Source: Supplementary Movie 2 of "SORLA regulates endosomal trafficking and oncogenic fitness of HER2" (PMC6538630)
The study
HER2 is a growth-promoting receptor and cancer gene product. How it moves between the cell surface and internal compartments is debated. The authors test whether SORLA, an intracellular sorting protein, has any part in HER2 trafficking, using human cancer cell lines.

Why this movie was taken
To follow both proteins together in living cells. The cells are MDA-MB-361, a HER2-amplified human breast cancer line, expressing SORLA-GFP (green). Red is trastuzumab, an anti-HER2 antibody, tagged with AlexaFluor 568. The live-imaging methods describe incubating cells with it on ice for 1 h, washing, then adding warm medium, so red reports HER2 bound by the added antibody. Yellow means green and red overlap in the image. This is live confocal imaging in the cytoplasm; a companion movie views the region near the plasma membrane by TIRF. Single merged panel, 27 frames; the frame interval is not stated for this movie. Scale bar 5 µm.

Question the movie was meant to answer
Where are SORLA-GFP and labelled HER2 within the cell, and how does each behave over time relative to the other?

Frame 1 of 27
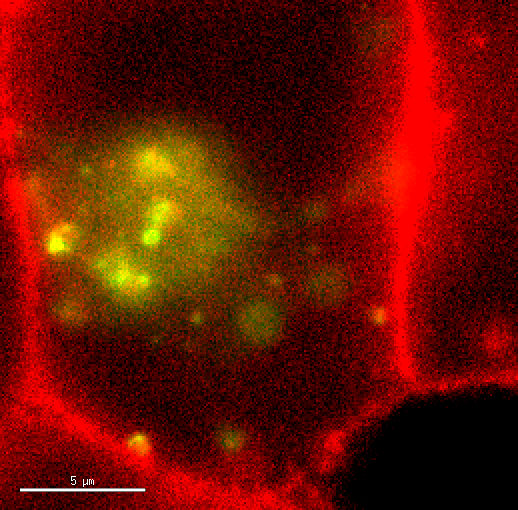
HER2 is a receptor tyrosine kinase that drives growth signalling from the plasma membrane, and in these HER2-amplified cells most of the antibody-bound pool is still at the surface: trastuzumab outlines the cell most strongly where it abuts its neighbours, where two receptor-rich membranes lie side by side. Some receptor has already been internalised. Trastuzumab was bound on ice, which blocks endocytosis, so labelled HER2 inside the cell most likely entered after warming.

SORLA is a transmembrane sorting receptor that, in other cells, cycles between the trans-Golgi network, endosomes and the surface, using adaptors such as retromer and GGAs. Here SORLA-GFP concentrates in a cluster beside a dark area that is probably the nucleus, consistent with Golgi and recycling or late endosomes, though no organelle marker confirms this. HER2 overlaps SORLA in bright parts of that cluster and in separate vesicles close to the cell border, probably endosomes. Larger, dimmer SORLA-bearing bodies carry less HER2. The neighbour across the junction contains HER2 spots without evident SORLA-GFP, so HER2 can apparently be internalised without the tagged protein.

Overlap in one frame shows only proximity within optical resolution. The test is whether both proteins move together on the same carriers.

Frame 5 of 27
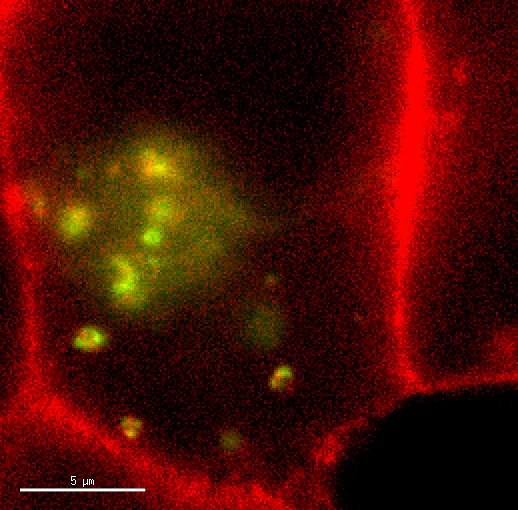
SORLA and HER2 now pass the test of shared movement: both stay on the same carriers as these travel through the peripheral cytoplasm. The clearest, an endosome-like body about 1 µm across near the cell-cell junction, moves almost 3 µm in one frame step, then about 1 µm, then turns partly back. Such runs and reversals suggest microtubule motors, though no cytoskeleton is labelled. A second vesicle, first resting against the lower border, shifts slightly inward with both proteins aboard.

A faint file of SORLA-bearing structures also links the tip of the perinuclear cluster to the right junction in frames 1 to 3, then breaks up by frame 4. It could be a track of small carriers or a tubule just out of focus.

Some carriers resolve into rings with SORLA-rich and HER2-rich patches, so both probably sit in the limiting membrane, perhaps in different subdomains; motion between channel exposures could exaggerate the separation. The perinuclear cluster stays anchored while its lower lobe rearranges, and surface HER2 remains abundant.

I would soften my earlier reading of the dim bodies as HER2-poor: one below the cluster probably came into focus as a sharp, dual-labelled carrier, so focus may explain some of their appearance.

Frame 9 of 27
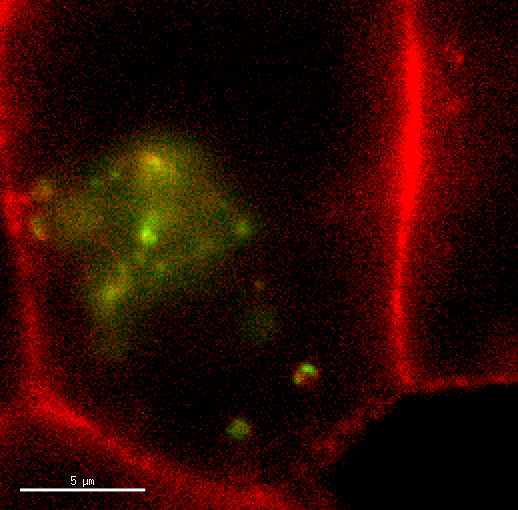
SORLA and HER2 keep travelling as shared cargo, and they also seem to hold separate positions on one carrier. The peripheral endosome-like body nearest the right-hand junction barely shifts for a step, then jumps about 1.5 µm and partly retreats, yet SORLA-rich and HER2-rich patches remain around its rim throughout. Because the patches persist while it is nearly still, motion between exposures is a weaker explanation; membrane subdomains are more likely, though their function is unknown.

Carriers also move in depth. The dual-labelled vesicle at the lower border fades, reappears and is lost again, while its dimmer neighbour vanishes and returns sharply with both proteins. Focus therefore explains these changes better than loss of cargo. The bright carrier below the perinuclear cluster is lost too, and only haze remains there; departure from focus or joining the cluster are both possible.

By the left junction, small dual-labelled vesicles shift between the membrane and a larger, fading SORLA body. Budding, arrival from the surface or simple passage would all fit.

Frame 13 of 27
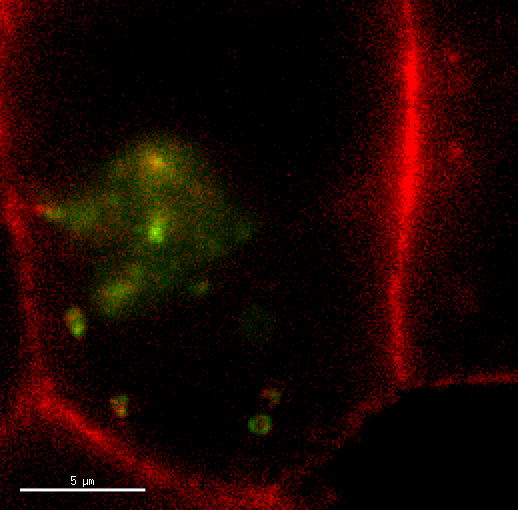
SORLA and HER2 continue to travel together on carriers that move in short bursts and pass in and out of the focal plane. The haze beneath the cluster sharpens into a dual-labelled carrier, which moves about 1.2 µm toward the left junction in one frame step and then nearly stops. This favours the focus explanation over fusion with the cluster for the carrier lost earlier, if it is the same one. Its HER2-rich and SORLA-rich ends stay distinct even when it pauses.

The carrier from the right-hand periphery drifts inward and dims beside a second vesicle. That one is now a ring with a SORLA-rich rim and HER2 partly inside it, perhaps intraluminal membrane or just the rim seen obliquely. A dual-labelled vesicle also appears near the lower-left membrane, only about 0.3 µm from where the earlier border vesicle was lost. The same vesicle returning to focus is the simplest reading, although fresh uptake is not excluded.

By the left junction, a small carrier separates from the larger SORLA body and then appears stretched toward the membrane, HER2-rich at that end. A HER2 spot with little SORLA already lay close to that place one frame earlier, so the carrier may simply abut it; a tubule is also possible. The neighbour's HER2 spots still lack evident SORLA-GFP.

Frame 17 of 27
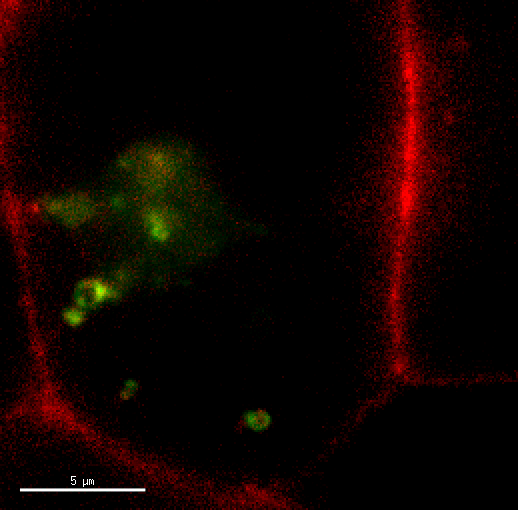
A large endosome-like body now emerges from the lower lobe of the perinuclear cluster, carrying SORLA and HER2 together. Over a few frames, haze sharpens into a ring about 1.3 µm across, with both proteins on its rim and a largely dark lumen. This supports the limiting membrane as their main location here, and their strongest overlap is on the side still touching the cluster. The lobe's leading edge has advanced about 0.8 µm until the ring meets the nearly stationary dual-labelled carrier. The two outlines remain distinct, so this is contact or docking at most, not demonstrated fusion. That carrier's HER2-rich and SORLA-rich ends become compact and mixed, through rotation or real redistribution.

The lower-left vesicle drifts about 0.7 µm inward, SORLA-rich end leading. The lower-right carrier brightens about twofold in both proteins for two frames and then returns to a dimmer ring. Because both rise together, passage through best focus explains this better than delivery of HER2. Its HER2-rich companion is lost from view, and from frame 16 a small HER2 patch with little SORLA lies against the carrier's inner side; it could be the companion, now docked, or a HER2-rich extension. By the left junction, another HER2 spot with little SORLA lies between the membrane and the larger SORLA body.

The cluster dims along with both labels across the whole field, so bleaching is the likeliest cause.

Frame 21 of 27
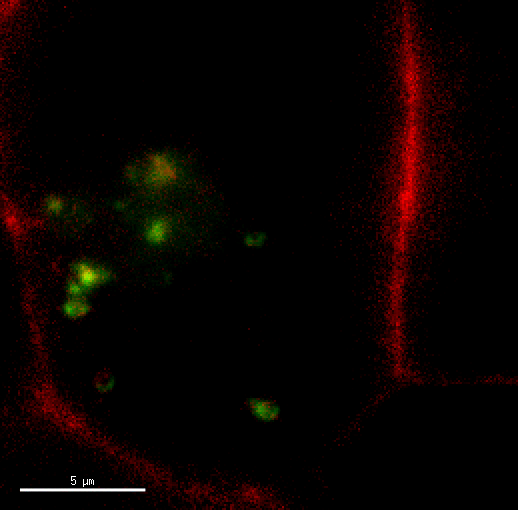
SORLA and HER2 remain aboard the same carriers, while HER2 also sits on small structures of its own. By the left junction, a compact HER2 spot with little or no SORLA slides about 0.5 µm alongside the membrane from frame 17 to 20 and is then lost there. A similar HER2 patch stays beside the lower-right carrier through frame 20, about 0.8 µm from its centre. Newly internalised receptor, or receptor leaving a SORLA carrier, would both fit.

The lower-left vesicle opens into a ring about 0.8 µm across, with SORLA along one arc and HER2 opposite. This arrangement lasts four frames as the vesicle moves about 1 µm toward the left junction, quickly then slowly. Here the HER2 side roughly leads, whereas SORLA led earlier, so neither protein consistently marks the front.

The large ring stays docked to the smaller carrier through a SORLA-rich contact. Its lumen becomes obscured as strong overlap concentrates in a compact patch, and its link to the perinuclear cluster fades. Detachment, rotation and focus all fit; fusion remains unproven.

Near the HER2 spot, a dual-labelled vesicle separates visibly from the fading SORLA body, possibly by budding. To the right of the cluster, haze sharpens into a SORLA-dominated ring with less HER2 than other carriers. Both labels lose about an eighth of their signal every frame, so the dimming of surface HER2 is mostly bleaching rather than receptor loss.

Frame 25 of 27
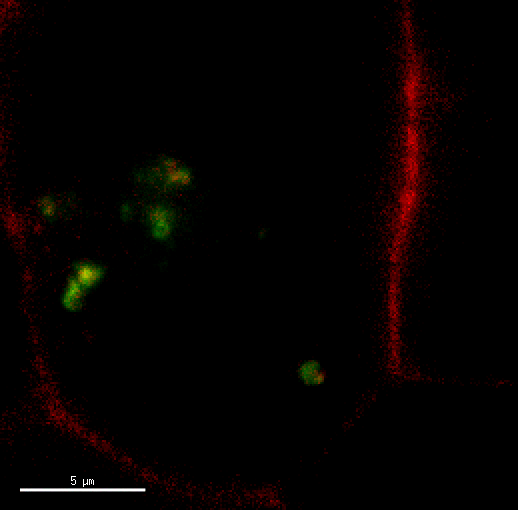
SORLA and HER2 make another long run on one carrier. The lower-right endosome-like body moves about 1 µm toward the right junction in each of two frame steps, then slows and turns slightly back. SORLA leads and HER2 trails during the run, and the HER2-rich end is on the side where the separate HER2 patch lay before, so that patch may have been drawn in or dragged behind. Once the body rounds up, its HER2 patch faces the junction. A motor pulling on the SORLA-rich end is possible, but rotation and stretching during the scan remain alternatives.

The docked group near the left membrane tightens. A side arm reaches from its upper body toward the perinuclear cluster through frame 24, perhaps the remnant of their link. The lower carrier briefly opens into a SORLA-rich cup with HER2 at the mouth, then the lower and middle bodies merge into one outline joined to the HER2-rich upper body. Fusion would fit, but so would closer packing or rotation.

The lower-left vesicle moves about 1.4 µm toward the docked group by frame 24, both proteins still aboard, then fades to a trace of HER2. The SORLA-dominated ring fades too; bleaching and loss of focus probably both contribute. By the left junction, the vesicle again adjoins SORLA haze before standing apart, so my budding suggestion looks weaker, and HER2 spots with little SORLA recur close to the membrane.

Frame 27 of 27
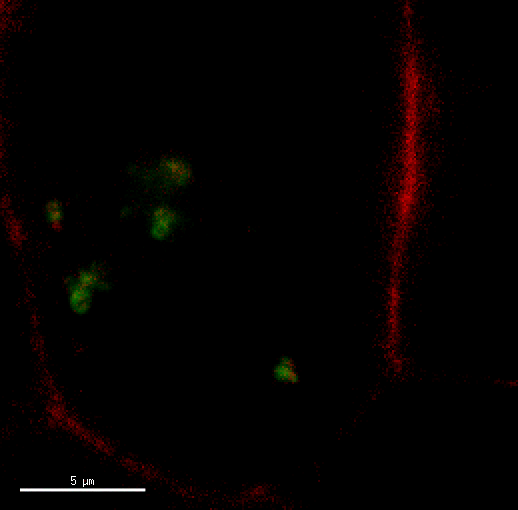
HER2 again appears on a spot without evident SORLA-GFP, and this one meets a carrier bearing both proteins. By the left junction, a HER2 spot near the membrane is followed by one beside the dual-labelled vesicle, about 0.9 µm further in. In the last frame they touch, mainly because the vesicle has moved toward the spot. If it is the same spot, it could be newly internalised receptor reaching a SORLA endosome; HER2 separating from that endosome is also possible.

The lower-right body reverses and moves about 1 µm inward, slowly then faster, SORLA leading and HER2 trailing. SORLA also led its outward run, but the lower-left vesicle argues against a general rule.

The docked group's side arm, indistinct two frames ago, is clear again as a small dual-labelled knob, and the HER2-rich upper body then dims and splays. Sorting tubules, separating vesicles or focus could explain this. The lower body keeps a ring-like outline, leaving fusion unproven.

Overall, SORLA and internalised HER2 share mobile carriers, while HER2 alone dominates the surface; co-transport does not show that SORLA directs HER2.

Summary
HER2 signals from the plasma membrane, and trastuzumab-bound HER2 stays most abundant there throughout, especially at cell-cell junctions. A smaller pool is already inside the cell at frame 1, probably endocytosed after warming. SORLA-GFP occupies a perinuclear cluster, probably Golgi and endosomes, and scattered vesicles, many also carrying HER2; a faint file of SORLA structures briefly links the cluster to the right junction (frames 1–3). By frame 5 both proteins ride the same endosome-like carriers, which run up to about 3 µm per frame step, pause and reverse, probably on microtubule motors. At frame 9 the two proteins occupy different patches around one carrier's rim. By frame 17 a dual-labelled ring about 1.3 µm across emerges from the cluster and touches a smaller carrier; the group tightens by frame 25, but fusion is unproven. One carrier runs outward in frames 21–23 and back inward by frame 27. Small HER2 spots with little SORLA appear beside the left membrane and beside a dual-labelled carrier (frames 16–20), and one touches a dual-labelled vesicle at frame 27. Both labels fall together by about 12–13% per frame, as bleaching would do, so the fading does not show receptor loss. The frame interval is unstated, so speeds are unknown.

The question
The movie answers this partly. Location and shared behaviour are fairly clear: SORLA-GFP is mainly intracellular, HER2 is mostly at the surface, and the two meet in the perinuclear cluster and on mobile vesicles (frames 1, 9, 17, 21 and 27). Repeated joint movement (frames 1–5, 21–27) makes chance overlap unlikely. Sharing is incomplete: a SORLA-dominated ring carries less HER2 than other carriers (frame 21), and HER2 spots without evident SORLA lie near or against SORLA carriers (frames 16–20 and 27). The movie does not show direct binding, organelle identity, net direction of HER2 transport or whether SORLA controls it. Other work reports that SORLA regulates HER2 traffic in breast cancer cells (PMC8732349), but this movie shows one field, SORLA-GFP and antibody-bound HER2, without a SORLA-depleted comparison.

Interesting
First, SORLA and HER2 occupy separate arcs of single carriers (frames 9 and 21). This could reflect sorting subdomains, such as retromer-rich and degradative or recycling regions. I am moderately confident in the separation, because it persists over several frames, but not in its function. Simultaneous two-channel super-resolution imaging with retromer, HRS and Rab markers would test it.

Second, a large ring stays against a smaller carrier from frame 17, and the group looks more merged later, with a small side arm around frames 22–24 and again at frames 26–27. This could be docking, fusion or tubular sorting. Confidence is high for prolonged contact, low for fusion. Fast volumetric imaging with a photoactivated membrane or luminal marker would show content mixing.

Third, HER2 spots without evident SORLA lie next to SORLA carriers: one slides beside the left membrane (frames 17–20), one stays by the lower-right carrier (frames 16–20), and one touches a dual-labelled vesicle (frame 27). Newly internalised receptor may be joining SORLA endosomes, or leaving them. Confidence is moderate that such spots exist, low for their direction. Pulse-labelled HER2 tracked in 3D, with and without acute dynamin inhibition, would help distinguish these.

